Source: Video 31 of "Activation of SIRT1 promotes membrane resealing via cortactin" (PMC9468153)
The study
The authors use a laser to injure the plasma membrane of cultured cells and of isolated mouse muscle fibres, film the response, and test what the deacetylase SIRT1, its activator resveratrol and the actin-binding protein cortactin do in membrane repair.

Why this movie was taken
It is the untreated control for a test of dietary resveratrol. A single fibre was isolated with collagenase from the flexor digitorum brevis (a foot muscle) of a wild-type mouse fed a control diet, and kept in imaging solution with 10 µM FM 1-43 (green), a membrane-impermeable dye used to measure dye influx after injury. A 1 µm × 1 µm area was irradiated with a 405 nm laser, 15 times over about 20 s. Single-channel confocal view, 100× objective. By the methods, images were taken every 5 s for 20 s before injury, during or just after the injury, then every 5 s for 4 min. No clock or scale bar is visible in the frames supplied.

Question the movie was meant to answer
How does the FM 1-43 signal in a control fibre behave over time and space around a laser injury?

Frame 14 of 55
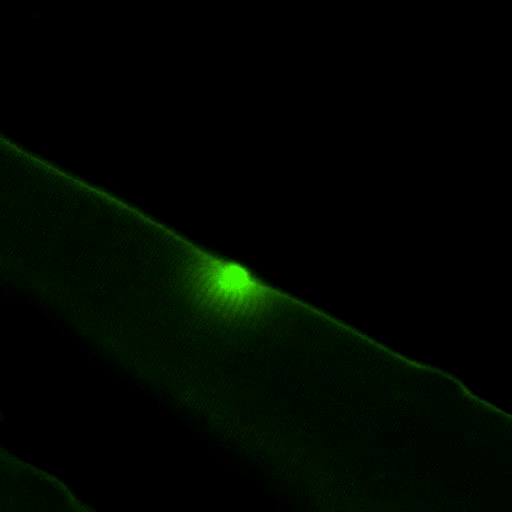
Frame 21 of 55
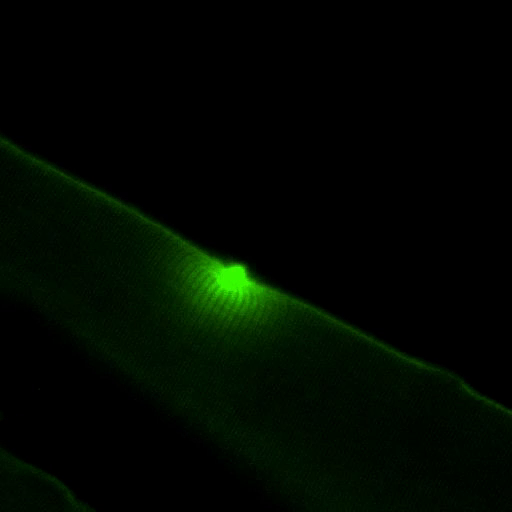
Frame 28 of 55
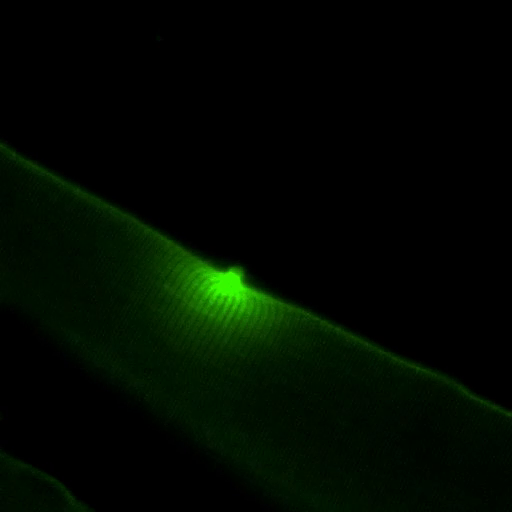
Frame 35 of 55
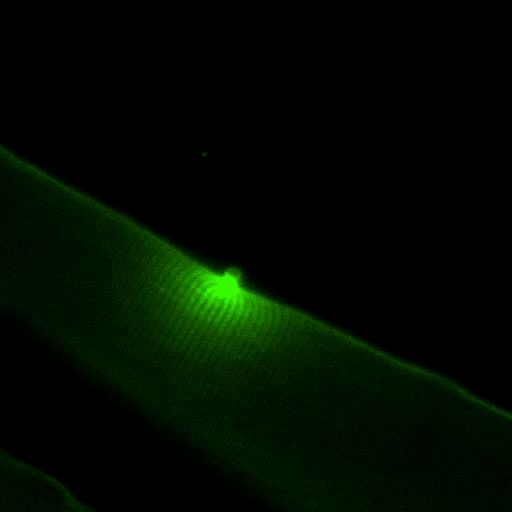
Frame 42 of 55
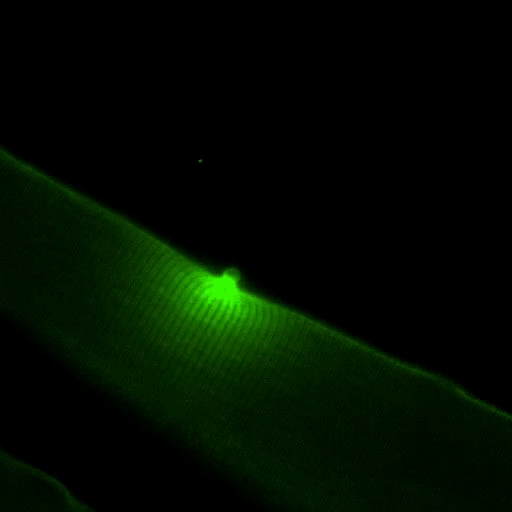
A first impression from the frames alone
Cross-bands fan into the wound from the first frames that reveal them and never relax. Seen: as soon as dye makes bands visible, about 20 s after the first wound frame, they already curve and converge on the core. They stay bent for the rest of the movie, while deeper bands run straight and the whole fibre does not shorten. Inference: the outermost sarcomeres may have gone into calcium-driven contracture and then locked, forming a plug of shortened myofibril that could narrow the hole and bind dye. Torn or heat-coagulated myofibrils pulling on the lattice are the main alternative. Why contracture would stay so shallow while dye travels much further is unexplained.

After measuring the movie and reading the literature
Muscle bands pull toward a laser wound
In one filmed muscle fibre, the cross-bands on both sides of a pinprick laser wound were pulled toward it over about 40 seconds, in a thin layer near the surface, and stayed bent to the end; a second fibre showed only a weak, one-sided version.

The cause of this movement was not tested: no calcium indicator, calcium-free wound or myosin block exists in these movies. Full two-sided convergence was seen in 1 of 2 fibres. What follows separates the measured movement from its explanation.

A muscle fibre is a lattice of sarcomeres, and its cross-bands act as a built-in strain gauge. Before injury the bands are straight. They are faint, at half the later period, as expected for two T-tubules per sarcomere, which permits a before/after test. Early against late pre-injury frames gives shifts near zero. In the first wound frame, bands 60-105 px away have moved 0.7 px toward the wound on average; this grows to 3.4 px by frame 14, about 40 s later, and spreads outward. The bend is therefore not simply present once dye reveals it.

It is shallow. Late in the movie, at 60 px from the wound, bands are displaced 6-7 px at 14 px depth, about 2 px at 28 and about 1 px or less at 36. 'Never relaxes' needs softening: the far-field shift drops about 15% by frames 19-20 and some positions dip until frame 29, during a whole-fibre shift. The later rise may partly reflect how the surface was located. The bend is still present at frame 55. Deep spacing shows no shortening of the whole fibre.

Both sides move inward, so tissue at the wound has become shorter, roughly 16% over 60 px (inferred). Direct spacing counts beneath the core agree only mildly, and the last window disagrees. Simple recoil of torn myofibrils would go the other way.

Calcium-driven contracture is the leading explanation because pull builds after the first wound frame and membrane holes are known to cause focal hypercontraction. Heat-shrunken protein with slow creep, or collapse after material is lost, remain possible. The reader's 'plug' is untested; signal rises to the last frame, so no complete seal is visible.

The only other fibre movie opened, from a resveratrol-fed mouse, bends on one side; its other side moves slightly away from the wound at some depths, and its far-field pull is several times weaker. With one fibre each, neither treatment nor fibre variability can be inferred.

The paper measures only dye intensity and shows this fibre in Fig. 7d, where bands are not resolvable. Supplement 2 pages were not viewed as images. Contracture after membrane damage is known; what is left as new is a measured, local, time-resolved pull around one laser wound. The deciding experiment is the same wound in calcium-free solution and with myosin blocked.

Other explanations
1. Heat coagulation and shrinkage of protein at the laser spot with slow elastic creep (about 25%). For: inward, local, lasting; some shift in the first wound frame. Against: more than three quarters of the far-field shift develops after that frame (0.74 to 3.38), though creep could mimic this.

2. Collapse of the spot after loss of material, or closure of a cortical actin ring (about 15%). For: a bleb appears outside the wound; the paper reports actin gathering at injuries in cultured cells. Against: shift reaches at least 28 px (about 7 µm) deep and starts early. Not tested directly.

3. Torn myofibrils recoiling (under 5% here). Cut ends should move away; both sides move toward the wound in this fibre. In Video 32 the right side moves slightly away, so recoil could contribute there.

4. Artefact, focus change or pre-existing bend (under 3% for the bend itself). Bands straight and null near zero before injury. Fine timing after frame 21 is affected by the whole-fibre shift.

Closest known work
Nearest opened: PMC11096208 (passages), review of myotoxin injury: membrane disruption, calcium influx, focal hypercontraction with shortened sarcomeres and misaligned Z lines, 'delta lesions', followed live 3-4 min after toxin. Same: membrane damage then local contracted sarcomeres. Left as new: band displacement around a laser point wound, measured over time, in one fibre.
PMC6320626 (passages): FDB fibres injured by needle; hypercontracted fibres, all PI-positive, are excluded. Whole-fibre, no local map.
PMC6594621 (passages): related SIRT1 membrane-resealing study; returned passages describe no sarcomere deformation.
Not opened: PMC10499977, toxin hypercontraction attributed to calcium influx; PMC4992861, UV-laser dye-influx assay on fibres.

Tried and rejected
Peak counting at depth 24 (saturated zone) gave nonsense. T-tubule tracking within about 45 px of the wound wraps and gives erratic values (for example +45: -5.2 to +0.2), so it was not relied on. Kymographs were too confounded by fibre drift. Simple two-sided recoil was rejected for this fibre on direction. Videos 29, 33 and 34 were opened hoping for fibres but are cultured cells. The nine literature searches gave no description of bands converging on a laser wound; they cover open papers by title and abstract only.

